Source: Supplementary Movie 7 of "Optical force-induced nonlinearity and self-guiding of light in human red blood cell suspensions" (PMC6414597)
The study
The authors suspend washed human red blood cells from anonymous donors in isotonic, hypotonic or hypertonic buffer, send a continuous laser beam through the suspensions, and use optical tweezers with a microscope to examine the optical forces on the cells.

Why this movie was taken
It is one of three films (Movies 5-7), one per buffer, taken with a 960 nm laser beam at 100 mW through a 100x oil immersion objective (NA 1.3). This one is the hypertonic buffer (14.0 mg/mL NaCl), in which red cells are described as shrunken, irregular and spiky; the authors assume an average diameter of 6.4 µm. It is a single greyscale CCD camera view of a droplet between slide and cover slip, with no fluorescent marker. The dashed green circle is drawn on to mark the beam position. It was not meant to show stable trapping of a single cell. No clock or scale bar is printed; frame interval and scale are not stated, and many frames are repeats.

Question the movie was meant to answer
How, if at all, do cells around the beam position move while the laser acts on them in hypertonic buffer?

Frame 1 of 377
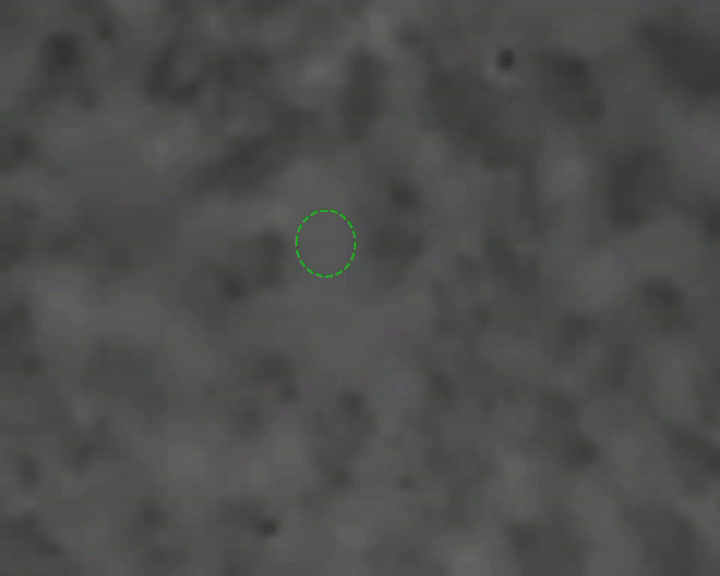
These are washed human red cells, each a flexible spectrin-backed membrane around a concentrated haemoglobin solution, without nucleus or organelles and unable to swim. Suspended cells move only by sinking, Brownian motion, flow or an outside force. In 14.0 mg/mL NaCl, well above the roughly 9 mg/mL that is isotonic, water leaves by osmosis, largely through aquaporin-1. Haemoglobin then becomes more concentrated, which raises the cell's refractive index above that of the buffer, while the surplus membrane crumples into the shrunken, spiky form known from other work.

That index difference is what the experiment probes. A focused beam should draw higher-index cells toward its brightest region by the gradient force and push them along its axis by scattering. Haemoglobin absorbs weakly at 960 nm, but water absorbs some, so mild heating and convection could also move cells.

At the start the suspension is crowded and dispersed, with cells appearing as soft, irregular dark patches at different depths. The beam site itself holds no distinct cell, though cells lie close on both sides, so there are neighbours available to be drawn in. Most are too defocused to show spicules; the small dark spots may be cell edges, crenated cells or debris. One frame cannot show whether the laser is already acting.

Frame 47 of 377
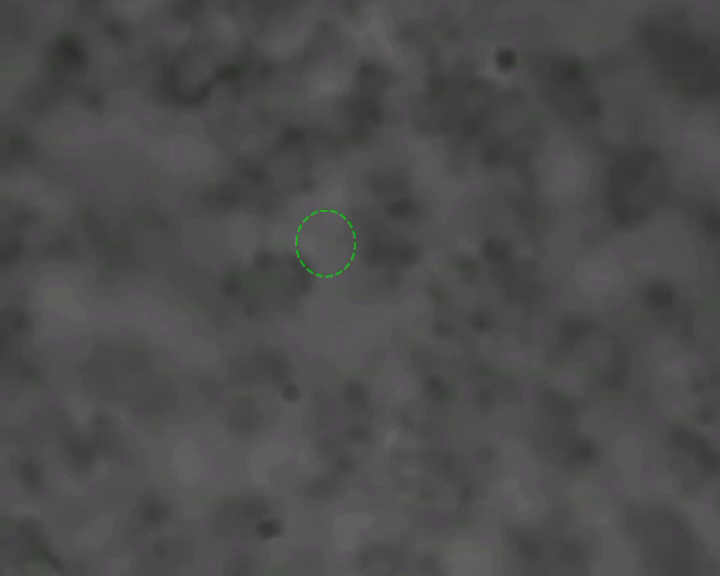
Red cells bordering the beam begin to move inward abruptly near the end of this interval, while the wider suspension stays nearly still. Until frame 38 the neighbours are no more restless than distant cells, as expected of heavy, micrometre-scale cells whose Brownian motion is slow. In the next two new images, at frames 43 and 47, change beside the beam rises to two to three times that far away. The cell on the left extends or slides until its dark edge reaches the lower rim of the beam site. The elongated shadow above breaks into several patches, so cells there have probably tilted or changed depth, and the dark lobes on the right shift slightly and gain a third. Distant cells stay put, which argues against bulk flow or stage drift.

This sudden, local onset probably marks the laser coming on, since motion in the companion isotonic film also starts at frame 43; if so, the earlier frames are a laser-off baseline. The gradient force pulling on dense, haemoglobin-rich cells would explain it. Local warm convection would start with the laser too, whereas chance rotation of one cell would not disturb several sides at once. No distinct cell occupies the centre of the beam site yet.

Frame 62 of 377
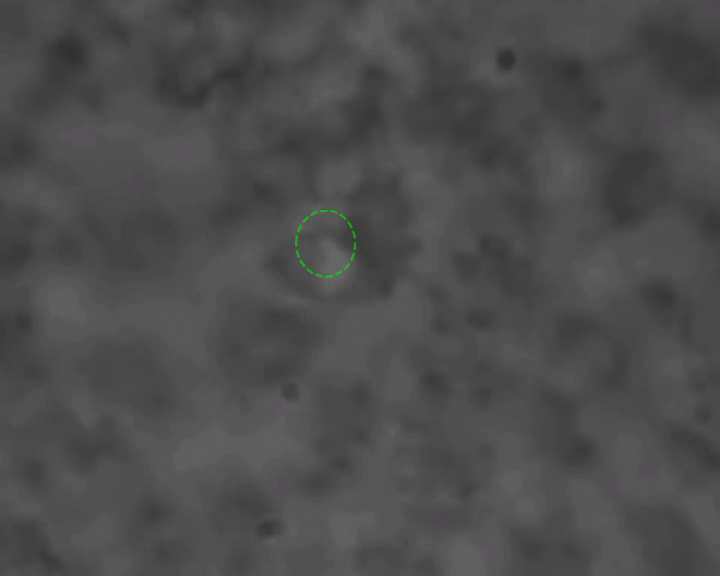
The beam is now pulling in the nearest red cells: the left-hand neighbour leaves its place and moves into the beam site. It first holds at the lower rim, then shifts quickly, clearing its old position as dark material appears inside the site. By the end, a dark-edged outline curves around the lower side of a brighter centre. The dark lobes on the right have joined into one knobbly body about a cell tall, probably a single crenated cell, which closes up against the other side. The bright centre is probably dense haemoglobin acting as a lens, or a change in tilt or depth, rather than a gap in the cell.

A defocused cell below also darkens and seems to extend toward the beam. Movement from several sides supports the gradient force suspected earlier. Distant cells stay put, which argues against broad flow but not against local warm convection. The small dark spot beside the lower cell also stays put, but it says nothing about flow: the same mark appears in films of other preparations, so it lies in the optics. The overlapping outlines do not show how many cells are gathered, or whether they are held.

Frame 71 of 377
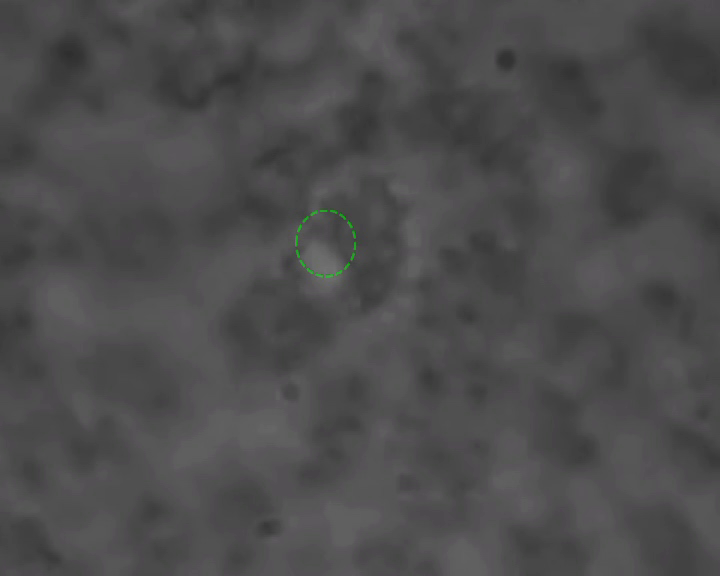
The pull toward the beam now reaches beyond the nearest red cells, to about two cell widths from its centre. The defocused cell below moves up until it almost touches the beam site, and small dark features to the right, probably parts of cells at other depths, shift inward by a fraction of a cell width. Convergence from different sides fits the gradient force, although warm convective inflow or drag by moving neighbours could add to it. Distant cells stay nearly in place, which argues against broad flow but cannot exclude a local inflow.

The right-hand cell presses against the beam and becomes narrower, longer and sharper, with a scalloped outer margin that fits a crenated membrane. It is probably turning edge-on and changing depth; red cells held in optical tweezers have been seen side-on (PMC4792142).

The curved outline breaks up, leaving a dark fragment on the left, so it probably involved more than one cell. The bright patch grows, then slips to the lower rim between cells, so my earlier preference for a haemoglobin lens over a gap was too firm.

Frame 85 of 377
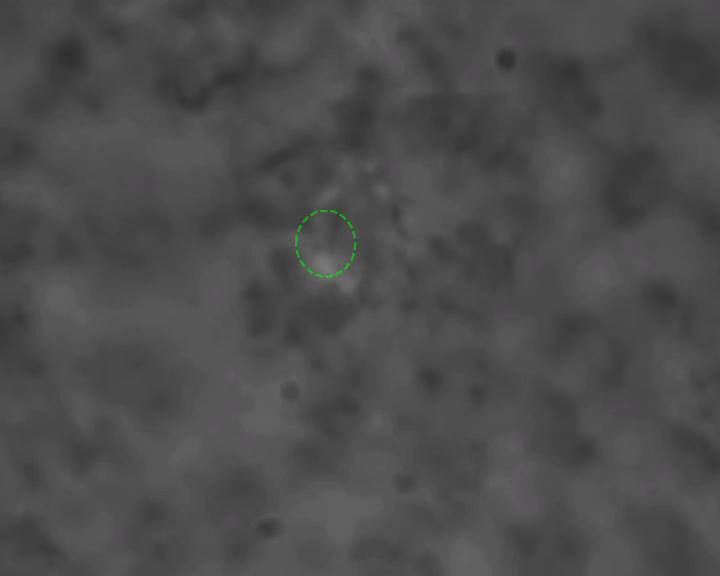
The beam keeps gathering red cells, and the cluster around it is becoming crowded and rearranging instead of settling into one held cell. The defocused cell below continues up to the lower rim, where its smooth shadow resolves into several separate dark lobes. It is probably rising or sinking into focus so that its crenated surface shows, although the lobes could equally be several overlapping cells, so calling it one cell was too definite.

The right-hand cell loses its dark, continuous outline and becomes a beaded margin of small bright and dark points. Such beading fits spicules acting as tiny lenses, and the fading suggests that the cell is tilting, moving axially under scattering force, or being overlapped by newcomers.

Small features farther right creep inward, while spots just below them stay put. That difference suggests the pull depends on depth as well as distance, unless the still spots are stuck to glass. Distant cells remain in place, so the response is still local.

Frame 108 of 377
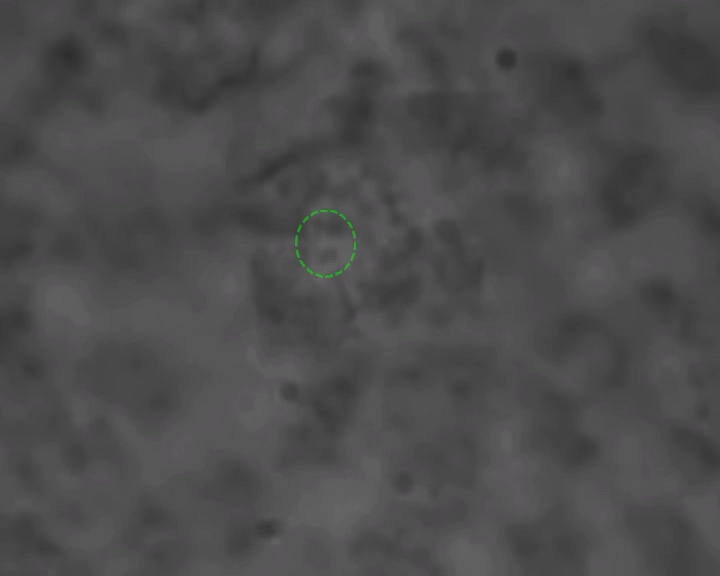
The beam is still recruiting red cells, now mostly from the right, and the cluster is growing outward as a loose crowd. The lobed cells on that side slide steadily inward by part of a cell width, and dark, knobbly material sharpens beside and below the beam, as expected if crenated cells are also moving into the focal plane. Two small dark spots farther below also shift toward the beam and fade, so my suggestion that they were stuck to glass was probably wrong; they are mobile, perhaps responding late.

Inside the beam site the bright patch dims and breaks into small light and dark points, probably spicules or overlapping membranes of cells changing tilt or depth. The lobes below blur into a broader shadow, while an edge at upper left lengthens and sharpens, consistent with a cell turning edge-on.

Distant cells still hold position. Local inward motion favours gradient force, but hydrodynamic drag by neighbours or weak convection could help carry the outer cells.

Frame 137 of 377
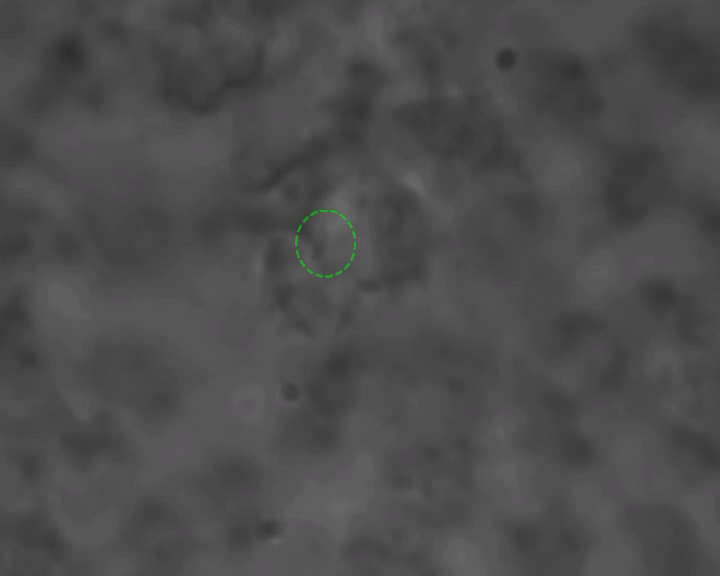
The red cells already gathered are now packing more tightly around the beam, so the loose crowd that had been growing outward contracts. Movement is slow at first, then faster late in the interval: the outer right-hand lobes slide inward and merge with those nearer the beam into one compact, angular dark profile, while the lower-left cell edge moves in from the other side. Crenated cells are probably being pressed together and overlapped by the gradient force, although some may have left the focal plane under scattering force, which would also shrink the cluster.

Inside the beam site, light and dark patches keep changing, so no single cell settles there. The dark material below creeps toward the beam. Behind the incoming lobes, the zone to the right holds clearly less dark cell material than before, as expected if its cells have been drawn in, though some may only have gone out of focus. Distant cells barely move, so the pull remains local, and local convection is still not excluded.

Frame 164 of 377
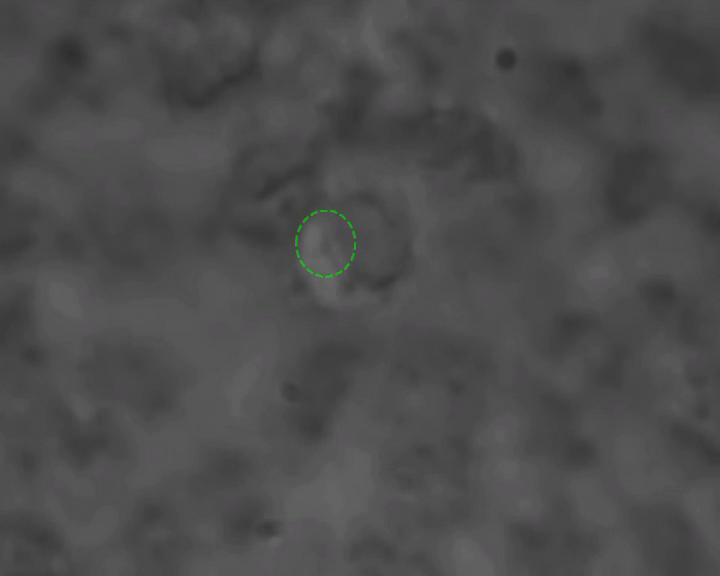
The red cells nearest the beam are still being drawn in, and the cluster tightens again. The lower-left cell moves most: its dark edge shortens and rises to the lower rim, while a bright patch within its outline spreads up into the beam site. The cell is probably sliding inward as it tilts or changes depth, although the patch could be light refracted between overlapping cells.

On the right, the angular profile first sharpens into a thick crescent, then thins and draws inward as a rounded, slightly knobbly outline overlapping the beam. This could be one crenated cell turning or shifting along the axis, so my reading of merged lobes pressed together is less certain.

Cells at upper right form a sharper arc with little net approach, so this is probably mainly a change in depth or tilt. Distant cells stay put, so strong inward motion remains local, consistent with gradient force, and no single cell is clearly centred.

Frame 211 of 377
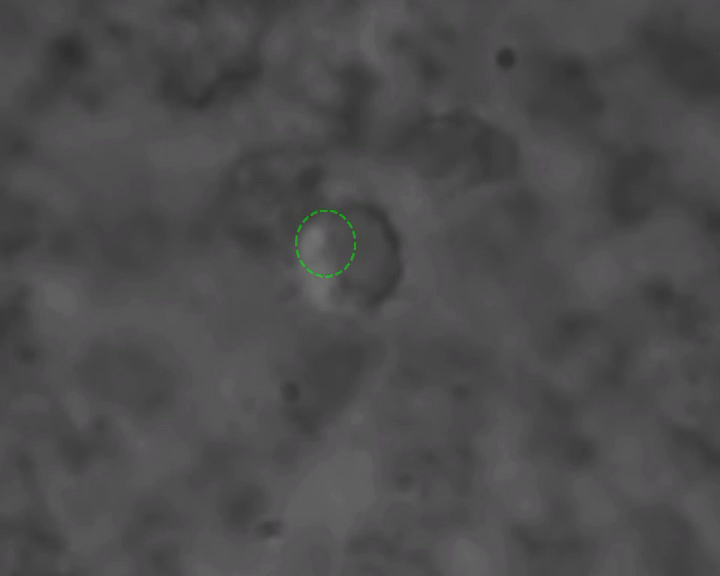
One compact body now dominates the beam site, as the crowded rearrangement gives way to a slower settling. The knobbly outline on the right first slips slightly inward and down, then nearly stops while its far margin darkens into a smoother, continuous crescent. With the bright patch inside the beam, that crescent makes one rounded profile about 6 µm across, judged against isotonic cells in the companion film, which is what a single shrunken cell should measure. The patch is therefore probably the near side of this cell. Because it rose from the lower-left cell earlier, two overlapping cells remain possible.

Gradient force probably draws the cell inward while scattering and tilt bring its rim into focus; smoother contours need not mean that its spicules have gone. The cell overlaps the beam but stays off-centre, perhaps because it is irregular or blocked by neighbours, so stable trapping is not shown.

At upper left, the elongated edge shrinks to a compact dark patch near the beam, probably by turning or changing depth. The upper-right cell sharpens without much approach, and distant cells hold still: inward recruitment has all but stopped.

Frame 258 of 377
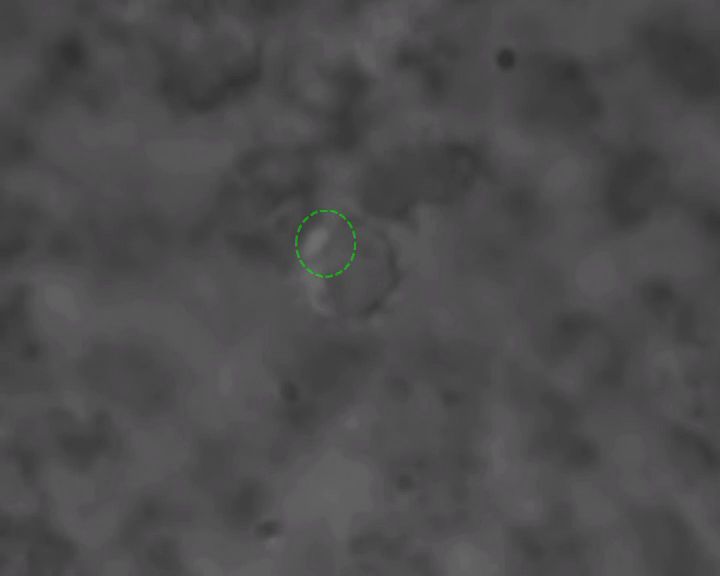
The beam is recruiting again after a pause: the upper-right red cell, which had mostly changed focus until now, is being drawn in. For most of the interval the rounded cell overlapping the beam keeps its place and dark crescent, suggesting that optical pull, drag and neighbour contact are roughly balanced. Late on, the upper-right cell slides down and inward by a good part of its width, until its lower margin nearly meets the rounded cell. The slowing I noted earlier was therefore a lull, not the end of recruitment.

As the newcomer closes in, the rounded cell slips slightly away from it, its rim thins and fades, and its bright patch narrows to a streak. The thinning rim also looks finely scalloped, so the earlier smoothness was probably a matter of focus and the membrane still crenated. The cell is probably being nudged, tilted or shifted along the axis as both cells compete for the same bright region, though scattering force alone could do this. The compact dark patch at upper left also dissolves, probably by leaving focus. Distant cells stay put, so the pull remains local and the rounded cell is not stably held.

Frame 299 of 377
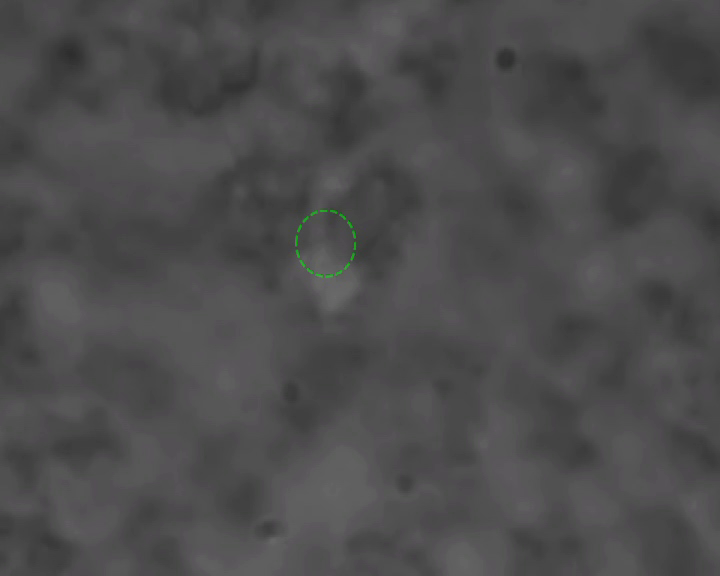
The newcomer is replacing the rounded red cell at the beam, so the site turns over rather than holding one cell. The rounded cell's rim breaks up early into a faint, knobbly outline in nearly the same place, which favours tilting or being pushed along the axis by scattering force over the sideways nudging I suggested earlier. Dark knobs persist along its lower margin for a while, as expected of a crenated cell passing out of focus. Between them a bright patch appears in the lower beam site and extends below it; this is probably the defocused cell acting as a lens, though light passing between neighbours could look the same.

The upper-right cell keeps sliding inward at a steadier pace. Its broad, slanting profile shortens and becomes more upright, and its dark edge enters the beam site by the end as the bright patch retreats below. It is probably turning edge-on as the gradient force draws it in. Knobbly material on the left also sharpens and closes toward the beam, probably partly through a change in focus. Distant cells stay put, so the pull remains local.

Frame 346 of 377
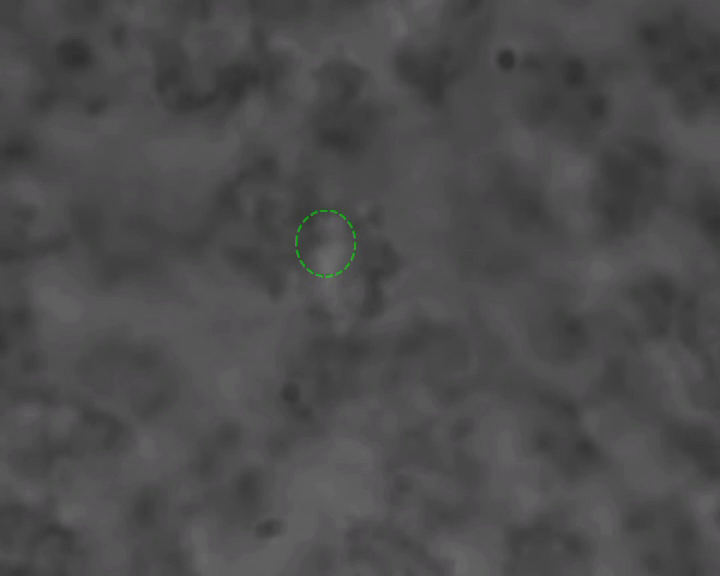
The newcomer cell slides down along the right side of the beam instead of centring in it, so the cluster rearranges again without any one cell clearly held. It changes little at first, then its arched profile drops and draws inward quickly, briefly forms a smooth crescent beside the beam, and breaks into a narrow, knobbly edge at lower right. A crenated cell turning edge-on while shifting along the axis would look like this, pulled by gradient force but perhaps blocked by neighbours.

The bright patch below meanwhile moves up into the beam site. It could be the newcomer's body acting as a lens or light passing between flanking cells, so calling this a replacement of the rounded cell was too definite. Dark material on the left also sharpens and closes in slightly.

At frame 313 cells across the whole field sharpen together and stay sharper, without travelling, so the focal plane has probably shifted relative to the sample. Some of the knobbly detail now seen near the beam therefore comes from focus, not optical force. The inward displacement itself stays confined to cells near the beam.

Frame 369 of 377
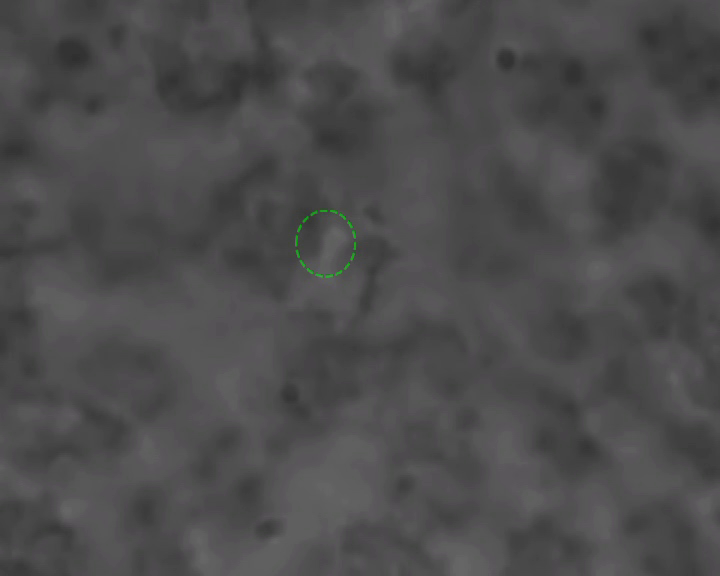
The cells at the beam now mainly turn and change depth, with little further inward travel, so recruitment has slowed again. The newcomer stays against the right side, and its narrow, knobbly edge gradually thins into a straight, slanting rod whose lower end leans slightly inward. That fits a cell turning further edge-on, the alignment I suggested earlier, though loss of focus alone could thin it. Its smoother look does not show that its spicules have gone.

Inside the beam site, the bright patch narrows to a slanted streak roughly parallel to the rod. In the companion isotonic and hypotonic films a similar bright streak crosses the beam when a cell there appears to turn edge-on, so rod and streak could belong to one tilted cell, although light passing between neighbours could look the same. At upper left, broken patches join into a straighter edge while material below them blurs, suggesting that cells there are also tilting or shifting in depth.

Distant cells hold their places. Gradient force, scattering and crowding may be near balance, but with no cell clearly centred, this could be another lull and does not show stable trapping.

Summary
In hypertonic medium, red cells lose water, concentrating their haemoglobin and raising their refractive index (PMC11011345), so a focused beam should draw them in by gradient force and push them axially by scattering. At frame 1 the beam site holds no distinct cell, and through frame 38 its neighbours are as still as distant cells. They begin to move abruptly at frame 43, probably when the laser comes on, and the left-hand cell enters by frame 62. Cells below and to the right converge through frames 71-108, then the cluster tightens by frames 137-164. A rounded body about one cell across overlaps the beam off-centre around frames 211-258, but its outline breaks up by frame 262 as an upper-right cell arrives. That cell slides along the right side of the beam by frame 346 and thins to a rod-like edge by frame 369, probably by turning edge-on or leaving focus. Recruitment comes in bursts separated by lulls (about frames 164-239 and after 346), and distant cells largely stay in place. The beam therefore gathers a crowded, changing group, with crowding, drag and scattering probably opposing a settled position. No clock is shown, so speeds are unknown.

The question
Cells near the beam move inward from several sides, while tilting, changing focus and displacing or overlapping one another. The movie answers how they move only partly. Frames 1-38 are a likely laser-off baseline, 43-71 show onset and convergence, 108-164 clustering, and 258-346 renewed recruitment. Inward motion is strong within about two cell widths of the beam and nearly absent farther out. This supports a local, laser-driven pull, most simply gradient force, over stage drift or broad flow. Local heating and convection remain possible: about 7 °C per 100 mW has been reported for a 985 nm trap, also near a water absorption band (PMC5700206). The small fixed spots cannot test for flow, because they recur in films of other preparations and so lie in the optics. Axial pushing is only inferred from focus changes, and a whole-field change near frame 313 was probably a shift of the focal plane. The film cannot give force or speed. Inward motion is several times larger here than in the isotonic and hypotonic films, but with one film each and different focus and starting arrangement this does not isolate osmotic state. Stable single-cell trapping is not shown.

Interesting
First, a cell at the beam looks rounded and fairly smooth-rimmed (frames 211-243), although crenation is expected. Optical stretching or warming might smooth the membrane, but the rim looks scalloped again at frames 253-258 and knobbly at 262, so defocus is more likely. My confidence in real smoothing is low. Imaging one cell in three dimensions before, during and after exposure, with a heating control, would test this.

Second, the suspension to the right of the beam empties: dark cell material covers about 21% of the zone one to two cell widths away at frame 71, about 10% at 137 and 8% at 258, while the far field is unchanged. Below the beam the loss is slight. Recruitment may deplete a local zone and so cause the lulls. My confidence is high for the loss of visible material and low for the cause, since cells may only have left focus. Counting cells through depth with the laser on and off would test it.

Third, edges near the beam become elongated (frames 137 and 369), and a bright streak at frame 369 resembles one that crosses the beam in the isotonic and hypotonic films as a cell there appears to turn edge-on. This suggests edge-on alignment despite irregular shape. My confidence is low to moderate. Tracking the orientation of isolated crenated and discoid cells, including with rotated laser polarization, would separate optical torque from crowding.

